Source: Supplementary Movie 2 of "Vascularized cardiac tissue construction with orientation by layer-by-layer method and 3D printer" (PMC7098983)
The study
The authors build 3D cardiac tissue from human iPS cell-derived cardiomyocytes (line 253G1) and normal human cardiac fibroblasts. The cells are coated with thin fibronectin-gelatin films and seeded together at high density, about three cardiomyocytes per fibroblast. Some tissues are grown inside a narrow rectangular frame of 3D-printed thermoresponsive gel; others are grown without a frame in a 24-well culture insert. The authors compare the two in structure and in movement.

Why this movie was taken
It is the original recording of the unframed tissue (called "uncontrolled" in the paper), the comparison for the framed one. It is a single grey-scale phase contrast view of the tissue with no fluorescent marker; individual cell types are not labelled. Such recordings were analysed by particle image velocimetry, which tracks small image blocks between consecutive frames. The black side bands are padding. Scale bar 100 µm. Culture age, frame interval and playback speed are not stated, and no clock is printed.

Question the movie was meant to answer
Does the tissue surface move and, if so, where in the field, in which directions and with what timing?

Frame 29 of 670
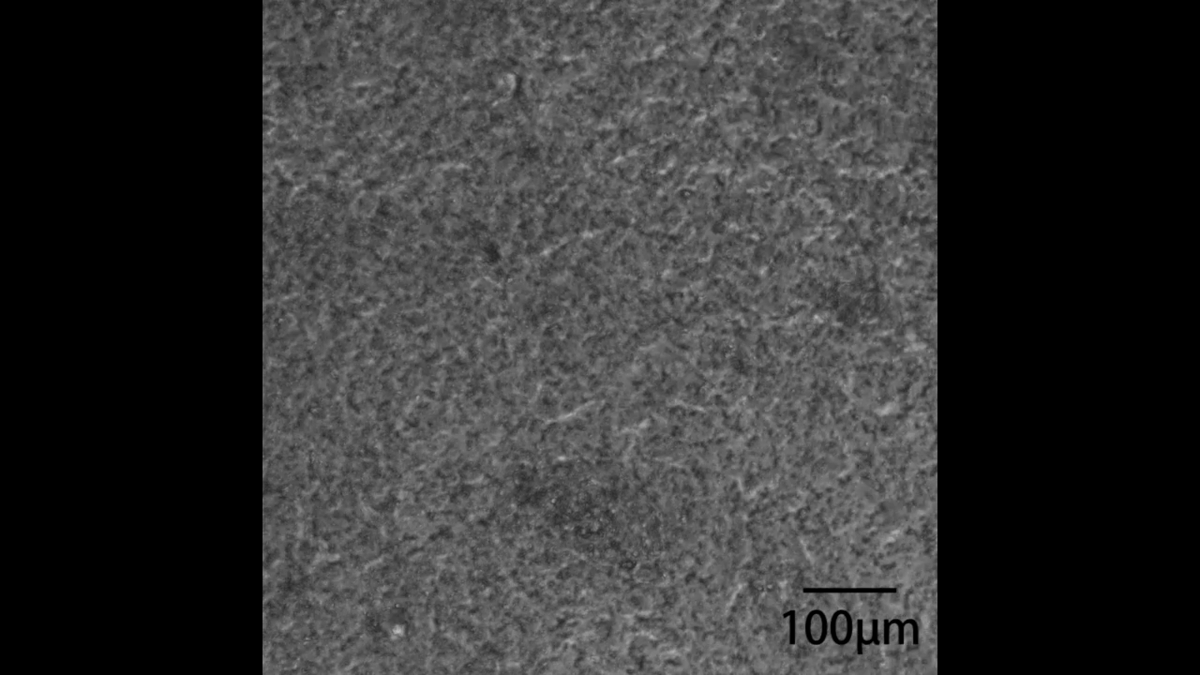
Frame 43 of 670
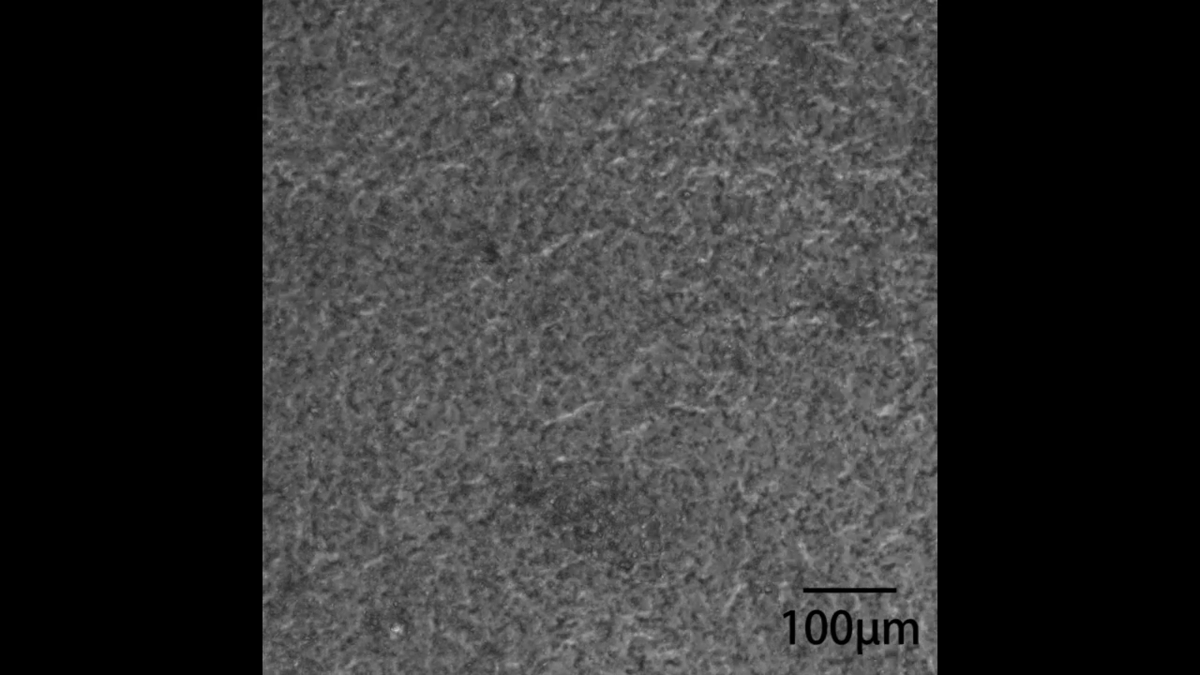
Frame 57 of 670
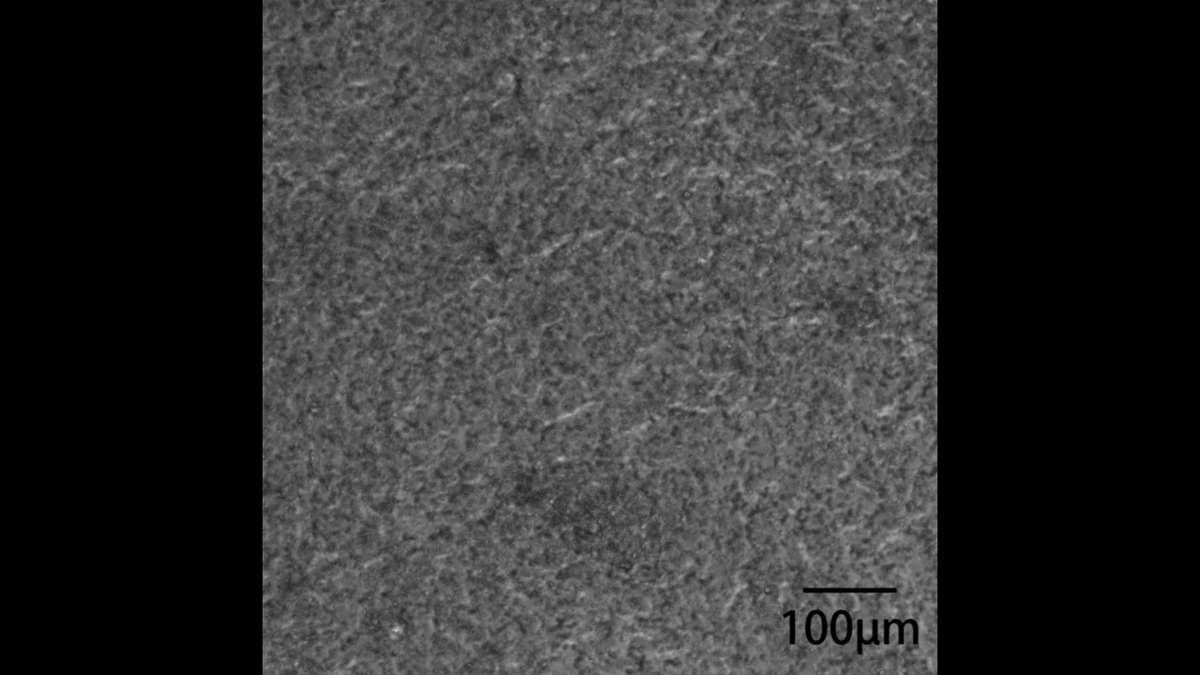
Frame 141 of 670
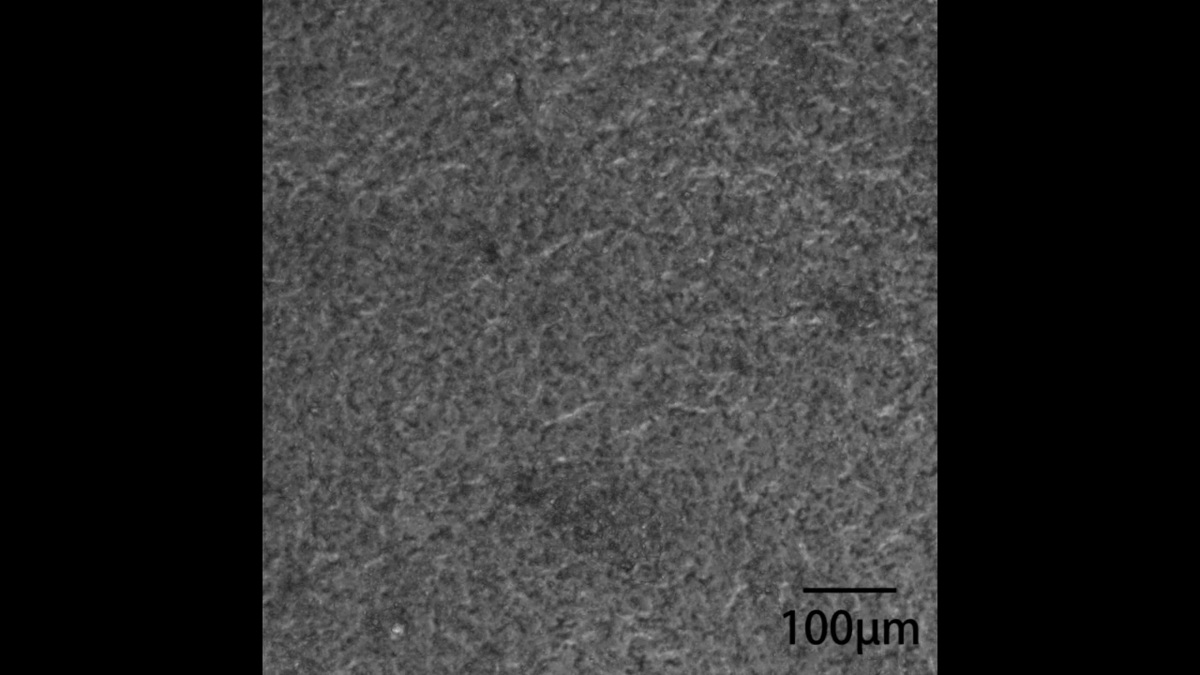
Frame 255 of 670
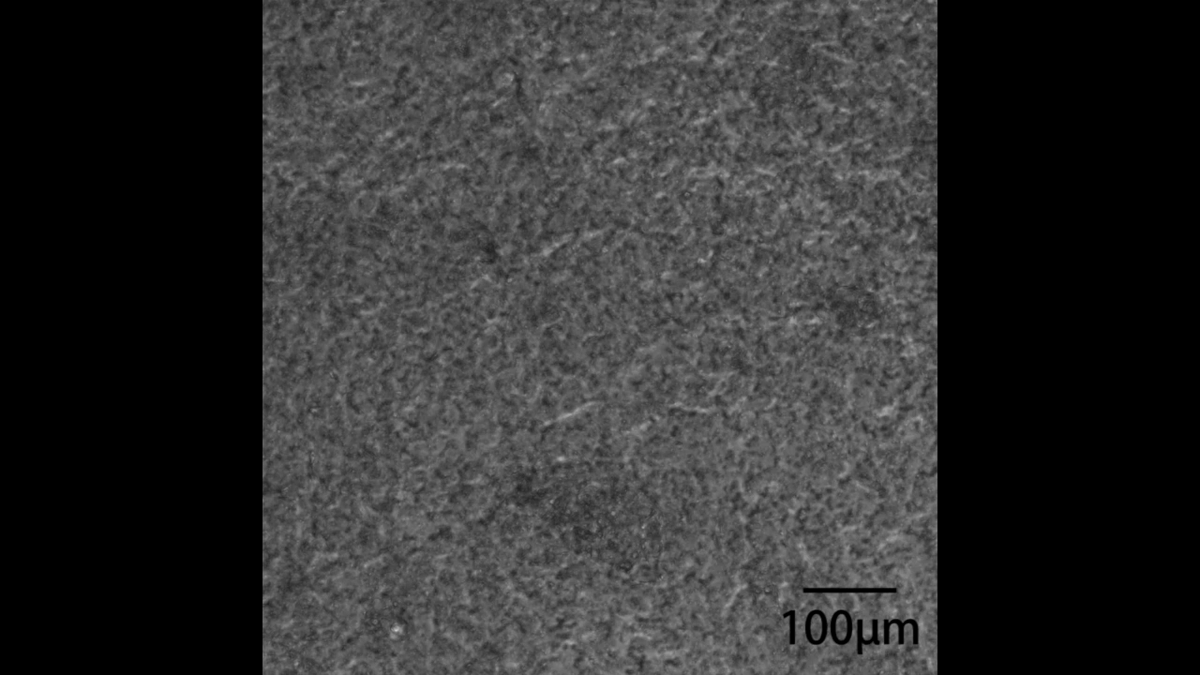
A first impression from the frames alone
The unframed tissue beats with a fixed, repeatable displacement map and almost no net shortening. Without a frame one might expect pulls that are disordered or vary between beats. The same map instead recurs in all twelve contractions: the upper right moves about 2-4 µm toward the top, the lower left moves the other way by under a micrometre, and the central streaks move less than 1 µm. The notes measure less than about 0.2% length change across the whole field, yet the band between centre and upper right is stretched by roughly a percent. So the tissue is mechanically organised but unbalanced: probably some regions act as load while others, perhaps outside the field, pull. The frame's effect may then be to make pulls converge, not to create coordination. Uneven attachment to the insert could give the same map.

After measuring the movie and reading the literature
Unframed heart tissue repeats one uneven beat pattern
In one recorded field of lab-grown human heart tissue made without a shaping frame, all 12 beats show nearly the same uneven pattern of movement, with one corner shifting about 3 micrometres while the field as a whole hardly changes size; why it does so was not tested.

Limits first: the cause of the pattern could not be tested. There is one unframed field, no cell labels, no depth data, and no cut or release experiment.

What is seen is clear. In this field 12 of 12 contractions follow nearly the same displacement map. Three tracking methods give beat-to-beat correlations of 0.98 or more; without a quality filter on a sparser grid the minimum is 0.84 and the median 0.99. The upper right moves about 3 µm toward the top, the centre about 0.7 µm, and the lower left about 0.5 µm to the right and slightly down. The reader's "opposite" is therefore only true of the vertical sign. Across the field there is no net shortening in 12 of 12 beats; instead a trace of expansion, about 0.1% by 0.2%, which halves or more when only the best-matched blocks are kept. A band below the upper right is stretched vertically by 1.2-1.4% in 12 of 12 beats, while rigid-shift nulls give at most 0.1%.

Against these numbers: the band ranges from 0.5% to 2% with texture scale, image match is poor in the upper right, and sharpness drops 9-15% at systole, so motion in depth may inflate or hide strain. The map is not strictly fixed within a beat: one pattern carries 92% of variance. Two timing measures disagree, giving onset spreads of about 3.5 and 1.3 frames, so a small travelling component is not excluded.

The likeliest reading, inferred, is ordinary mechanics: a coupled tissue held at its borders or underside contracts against itself, stronger or freer parts shorten and others are stretched. Patchy troponin in the paper's uncontrolled tissue is compatible. Attached monolayers of the same cell type behave this way (PMC9299844), and tension beside compression has been mapped in beating cardiomyocyte tissue (PMC6895104).

The framed movie also repeats its map (median 0.979 on all blocks, 0.999 on well-matched ones) but shortens by about 2% across the strip and 0.2-0.7% along it in 10 of 10 beats. With one field each, and possibly strip edges in view, this does not show what the frame does.

The paper plots a matching velocity map and regular beats (Fig. 5b,c) but, in what I read, no strain, net length change or map constancy. What remains new is a set of numbers for a known behaviour.

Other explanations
1. Depth or focus change, or layers moving differently. For: upper-right match 0.36-0.81 and displacement there from -2.6 to -4.1 µm with texture scale; single-frame sharpness falls 9-15% at systole. Against: same overall map by block and multi-scale tracking; decorrelation nulls make no band. No z-data. Distorts the size, about 60%; makes the whole map, about 10%.
2. Stage shift, drift, compression. Against: rigid shift gives no band; drift first to last diastole 0.23 µm median. About 2%.
3. Travelling contraction. For: directional half-rise spread about 3.5 frames, earlier on the right; residual onset pattern repeatable, r 0.98. Against: the direction-free spread is only about 1.3 frames. Not excluded, since only every 2nd frame was decoded; about 20% as a contributor.
4. Passive or fibroblast-rich load region: fits the stretched band and patchy troponin, but cells are unlabelled here. About 35% as a contributor; not separable from an overpowered active region.

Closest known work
Nearest: PMC9299844 (opened by keyword passages). Attached hiPSC-CM monolayers move unevenly and multiphasically despite identical action potentials; this almost vanishes on detachment; its model has weak cells stretched by strong ones. Differs: monolayers on rigid dishes; no test of map constancy between beats in the passages read.
PMC6895104 (opened): strain maps of beating CM tissue with compression at the contraction centre and tension on either side. Differs in tissue; no framed/unframed comparison in the parts read.
PMC7511828 (opened in part): hiPSC-CM sheets, contraction from multiple sites, centre possibly passively stretched. Monolayer on electrodes.
PMC10965069 (opened by keyword passages): heterogeneous subdomain strain in microbundles, and the averaging-out of opposed strains.
PMC7098983: the source.
Left as new: only the numbers for this 3D co-culture field (12 of 12 beats alike, no net shortening, a band stretched by about 1%).

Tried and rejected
Dense small-window tracking of Movie 1: motion up to ~12 µm exceeds its range; replaced by wide block search. Small-scale divergence maps: largely tracker noise. Propagation from a 2-3 frame delay: shrinks but does not vanish with a direction-free measure; my earlier 'disappeared' was too strong. Two scripts gave no printed result and were rerun (15-17, 39, 41); a check ended before the framed movie.

